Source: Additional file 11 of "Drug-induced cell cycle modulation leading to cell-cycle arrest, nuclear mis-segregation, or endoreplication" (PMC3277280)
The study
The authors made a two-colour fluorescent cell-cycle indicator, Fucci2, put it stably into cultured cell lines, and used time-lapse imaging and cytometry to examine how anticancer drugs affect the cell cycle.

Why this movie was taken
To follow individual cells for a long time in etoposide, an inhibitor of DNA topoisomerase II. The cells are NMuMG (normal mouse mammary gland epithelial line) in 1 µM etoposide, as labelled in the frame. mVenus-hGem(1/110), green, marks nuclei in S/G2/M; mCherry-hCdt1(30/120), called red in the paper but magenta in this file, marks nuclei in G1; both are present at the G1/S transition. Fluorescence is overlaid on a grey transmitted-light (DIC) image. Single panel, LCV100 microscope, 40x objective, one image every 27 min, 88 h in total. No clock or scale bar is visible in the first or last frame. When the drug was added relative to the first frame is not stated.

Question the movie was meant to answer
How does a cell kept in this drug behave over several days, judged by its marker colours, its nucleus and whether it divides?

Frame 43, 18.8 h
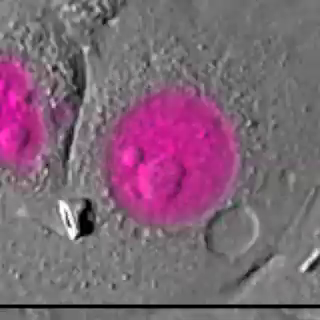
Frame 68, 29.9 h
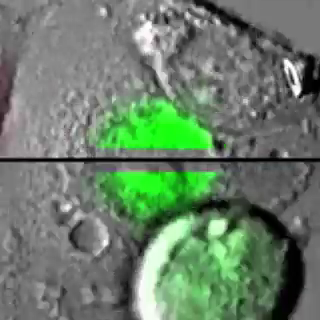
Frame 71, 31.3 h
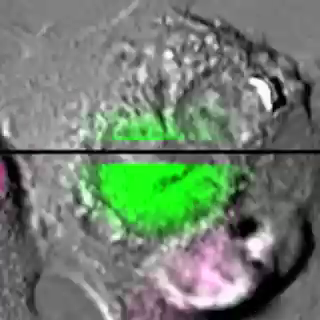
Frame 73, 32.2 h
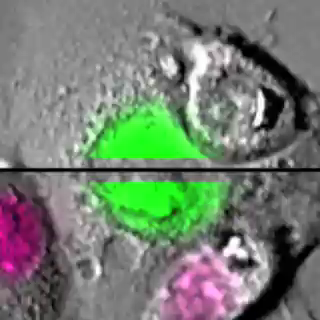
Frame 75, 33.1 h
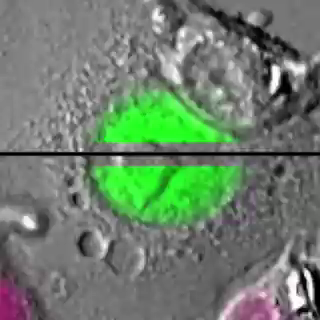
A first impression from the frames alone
Nuclear growth comes mainly in the G1-like resets, not in the long S/G2 phase. By eye on the contact sheets, the nucleus roughly doubles in area from about 10 to 17 h, just after the first mVenus-hGem loss. It then grows modestly to about 43 h, is almost flat from 43 to 54 h while mVenus-positive, and enlarges again once mVenus falls (54.9 to 70 h). If size simply followed DNA content, growth should be concentrated in S phase. Growth tied to the APC/C(Cdh1)-on state could reflect cell spreading, altered nuclear import or chromatin loosening at low CDK activity. The plateau may also mean that little DNA was made late in the 30 h mVenus phase.

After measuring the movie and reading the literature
Drug-treated nuclei keep enlarging, whatever the marker colour
In one etoposide-treated cell the nucleus did enlarge mostly during its two G1-like periods, but in 6 of 8 comparable non-dividing cells from two other movies it grew more slowly after entering the G1-like state than before, so the link to that state does not hold beyond this cell.

What could not be tested comes first: there is no z-stack, no DNA measurement and no perturbation, and the 1 µM population movie offers almost no clean non-dividing cells. Cause is therefore inferred throughout.

The cell in this movie twice loses its S/G2 marker without dividing, and its nucleus becomes enormous. The reader's impression that it enlarges mainly in the magenta, G1-like stretches is correct for this one cell. Projected area rises from about 3,600 px² before the first loss to 14,800 by 20-22 h, climbs to 23,900 through 33 h of mVenus, then reaches 52,000 by 76-79 h. Two corrections matter. The tile seams hide about 25 rows, which distorts the 24-42 h curve. And the green phase is not inert: its first 18 h grow at 0.0195 per hour, near the 0.0225 of the second magenta phase, while the last 8 magenta hours are flat.

The proposed link to the G1-like state fails in the sister movies. The 3 µM cell grew about 3.5-fold while green, did not step at mVenus loss, and grew about 1.7-fold while magenta. At 10 µM, seven non-dividing cells could be followed on both sides of the conversion; growth was slower afterwards in five and faster in two, with medians of 0.041 and 0.033 per hour. Across nine cells the area ratio over the conversion had a median of 0.99. My earlier statement that the rates were equal rested on four cells and is withdrawn. At 1 µM, of two possible single-nucleus conversions, one sped up afterwards and one stayed flat; both shrank at the conversion.

The growth itself is general in these movies. Magenta-only nuclei at 10 µM went from 271 to 443 px² over a day, and untreated nuclei mostly stayed between 50 and 110, so size does not simply follow S phase, though DNA was not measured. Continued growth of arrested cells is known: p21-arrested HT-1080 cells increase protein per cell almost exponentially for three days. The main cell's first rise also has a local cause: its nucleus was squeezed between neighbours and a vacuole, and the cell then spread. How much is flattening is unknown.

What remains is the swelling at 55-58 h, supported by the DIC rim. It is one event, begins before mVenus is gone, and lacks a counterpart elsewhere.

The source shows this cell frame by frame and the 3 µM cell likewise, without measuring area; Additional file 7 adds no sizes. The finding is a true description of one cell and not a rule.

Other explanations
1. Growth specific to the APC/C(Cdh1)-on (G1-like) state. For: main cell, 1 of 1; 2 of 7 at 10 µM; track 37 of file 5. Against: 3 µM cell; 5 of 7 at 10 µM; no step in 9 (median ratio 0.99); main cell flat at 80-88 h; widening begins before mVenus is gone. About 8%. A version limited to 1 µM endoreplicating cells is untested.

2. Area follows DNA content. For: early-green growth in the main and 3 µM cells; cells were typically faster while green. Against: long magenta-only growth in 10 µM nuclei and the main cell's first rise before green returns. DNA not measured. As the sole cause, about 8%.

3. Flattening or release of confinement at constant volume. For: vacuole, neighbours, then a very spread cell. Against as sole cause: roughly 14-fold area growth would need a 14-fold loss of height (inference). As the sole cause about 14%; likely contributor to the first rise. Untested without z.

4. Segmentation, saturation or seams. Seams distort 24-42 h, but both thresholds and seam-free frames keep the main pattern. About 5%.

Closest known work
Nearest opened: PMC2815749 (passages). p21-arrested HT-1080 cells, in G1 and G2, increase protein and GFP per cell almost exponentially for 3 days without dividing. Same: growth continues during arrest in either phase. Differs: whole-cell protein, daily averages, no Fucci, no nuclear area, no etoposide. Left as new: only time-resolved nuclear area by Fucci colour in a few endoreplicating NMuMG cells.
PMC3277280 (source, opened): same movie; enlargement shown, not measured by phase.
PMC12871375 (opened with a search for nuclear area, size and enlargement, no match; abstract): p21-driven G2 exit and endocycling under genotoxic drugs.
Abstracts only: PMC10008486 (hypertrophy in arrested cells); PMC9410708 (nuclear size scales with cell size, not set by DNA amount, fission yeast); PMC10850064 (joint nuclear and cell volume through the cycle); PMC4177564 (cell spreading and nuclear shape).
Five title-and-abstract searches found no paper plotting nuclear area by Fucci phase in endoreplicating cells; that is a limited search.

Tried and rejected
A first segmentation script returned nothing. Masks without seam handling gave false shrinkage at 24-42 h and a false jump near 80 h. Fitting the hidden seam height in each frame was unstable, so one fixed value was used. Fits at colour transitions (about frames 25, 49-53, 127-130) were mostly poor and were filtered out. The file 9 fit failed after 42 h and was redone with hand-placed centres.
My first draft called the 10 µM rates equal, from 4 cells with full windows. Using all 7 cells with slopes on both sides, growth is slower after loss in 5 of 7; the draft claim is withdrawn. Large areas in a check next to conversion (track 1: 396) come from tracking errors near conversion. Of 30 file 5 conversions most round up, divide or fragment, and file 3 conversions are normal divisions; neither set was used for phase rates.

